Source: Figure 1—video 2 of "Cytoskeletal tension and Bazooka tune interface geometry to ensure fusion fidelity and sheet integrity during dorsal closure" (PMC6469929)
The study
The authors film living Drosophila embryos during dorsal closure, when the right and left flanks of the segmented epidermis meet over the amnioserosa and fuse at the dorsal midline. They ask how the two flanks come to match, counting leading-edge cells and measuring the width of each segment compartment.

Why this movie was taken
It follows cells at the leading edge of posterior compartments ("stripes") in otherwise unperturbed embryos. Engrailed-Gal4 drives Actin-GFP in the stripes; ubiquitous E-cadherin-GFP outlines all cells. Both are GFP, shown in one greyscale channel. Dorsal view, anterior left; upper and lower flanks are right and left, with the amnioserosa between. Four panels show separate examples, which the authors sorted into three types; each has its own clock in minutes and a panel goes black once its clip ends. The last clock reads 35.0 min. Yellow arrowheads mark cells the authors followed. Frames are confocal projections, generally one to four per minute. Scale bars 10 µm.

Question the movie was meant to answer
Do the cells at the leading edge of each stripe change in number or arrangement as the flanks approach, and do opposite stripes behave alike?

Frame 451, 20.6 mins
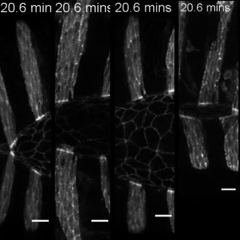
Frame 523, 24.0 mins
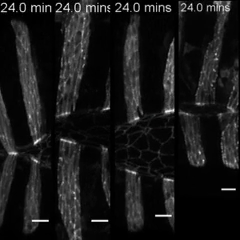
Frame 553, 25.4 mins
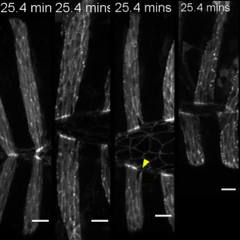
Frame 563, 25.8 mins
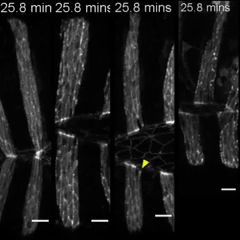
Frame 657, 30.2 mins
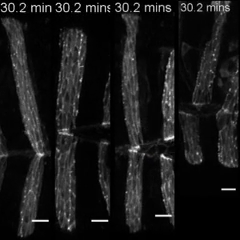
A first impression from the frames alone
Closure stalls at one misaligned stripe pair while its posterior neighbours stay in contact. Seen: the central gap narrows from about 9-10 µm to 7-8 µm and then holds to the end, with facing stripes still offset along the margin and the posterior pair touching. The other examples zip over the same clock interval. Inference: failed partner recognition, resistance from the compacted amnioserosa, weakened cable tension or a dying embryo could each cause this. Coincidence of stall and offset does not show that offset is the cause.

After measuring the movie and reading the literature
One fly embryo stops closing before its flanks meet
In one of four filmed fly embryos the two flanks stop about 8 µm apart at a pair of badly offset stripes while the next pair goes on joining; the film cannot show why it stopped, and gives no good reason to blame the offset.

What stopped this embryo cannot be tested from the film: there is no viability check, laser dose, tension measurement or later footage, and only one embryo does it.

During dorsal closure the two flanks of a fly embryo normally come together until matching stripes meet. In the fourth example they do not. I tracked both margins at the central stripe pair: the gap falls from 32.6 µm at frame 199 to 7.7 µm at 499, then stays between about 7.4 and 8.9 µm to frame 757. Images keep changing without a jump in position, so the clip is not frozen. Five of five comparison pairs close without such a hold: four in the other panels and one in the paper's first video. One of them, in panel 2, also slows late, taking about 100 file frames for its last step; the hold here lasts about 260.

The first reader's account needs correcting. The hold begins near frame 500-520, and slowing starts near frame 300 at 19 µm. The posterior pair is not merely in contact: its joining front moves from 10.4 to 1.9 µm behind the lower stripe's edge. That measure mixes seam advance with offset, and a second reading puts the starting offset near 4 µm. The central offset shrinks from about 13 to 9 µm.

Offset as the cause is therefore weak but not excluded (about 10%): slowing came before likely contact, and a neighbour with some offset joined. My leading guess, about 45%, is a general loss of closure drive through damage, ill health or mounting, because visible tissue movement fades together and the panel dims. Against it, the seam advances, a small wedge extends from the upper stripe, some tissue still moves at frames 499 and 587, and the closing rate was steady from 353 to 523 before stopping. Amnioserosa resistance and weak zippering outside the crop remain open.

The displayed clock is probably 5-6 times fast: 0.2 min per image against 1.2 in the first video, at similar closure per image. The hold then lasted about an hour (inference).

Figure 1 supplement 3D ends on these unfused, offset stripes, without comment in the passages read. Figure 1 supplement 2, with individual embryos, stayed unopened when the call budget ran out. Failure of late zippering is known from mutants. This is a caution about one example, not evidence for a partner-recognition checkpoint.

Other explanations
1. Compacted amnioserosa resists, or no longer pulls (about 25%). For: gradual deceleration; flattened cells fill the opening. Panel 2 also slows late. Against: 5 of 5 comparison pairs still close. Not tested: tension.
2. Weak zippering or cable tension, including at the anterior end outside the crop (about 15%). For: the rough 45° angle is above the paper's control means (about 5-10°) and also above its myosin-weakened mean (about 22° at fusion). Against: stripe cables stay bright until late. Not testable in this crop.
3. Failed partner recognition caused by offset (about 10%). For: 1 of 1 stalled pair is also the most offset seen. Against: slowing precedes likely contact, and 1 of 1 neighbouring pair, offset by an estimated 4-10 µm, joined. One pair each cannot separate cause from coincidence.
4. Frozen or spliced frames: rejected. A wrong clock alters duration only. Unassigned: about 5%.

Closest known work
PMC6469929 (source; opened): the same clip; reports that weakened stripe myosin delays fusion and worsens alignment. Different: no stall in an unperturbed embryo in passages read.
PMC5339884 (opened in passages): nearest outside paper. Short stop and microtubules are needed for efficient final zippering, and filopodia for matching. Same: late zippering can fail. Different: mutant embryos; no stalled offset stripe pair in passages read.
What is left as new: only that 1 unperturbed embryo holds at about 8 µm beside an advancing seam.
PMC9102720, PMC8411571, PMC7642946, PMC9148979: abstracts only, dorsal closure defects or tissue resistance. Jacinto 2000 and Millard and Martin 2008 were not opened.

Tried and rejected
Two-peak gap tracking in panels 1 and 3 jumped between puncta and margins, so those rest on kymographs. The first video 1 tracker failed and was replaced by a row-restricted one, usable to about frame 681. Texture correlation inside the opening (0.73-0.93) could not tell live from dead tissue. Whole-panel correlation (0.81-0.94 late in panel 4, 0.87 in a fused control) does not prove arrest. Lower-edge detection at the margin jumps by up to 9 px. Frozen or spliced frames: rejected. Narrowed on review: the earlier claim that a neighbour with the same offset joined, since its offset is estimated at only 4-10 µm.

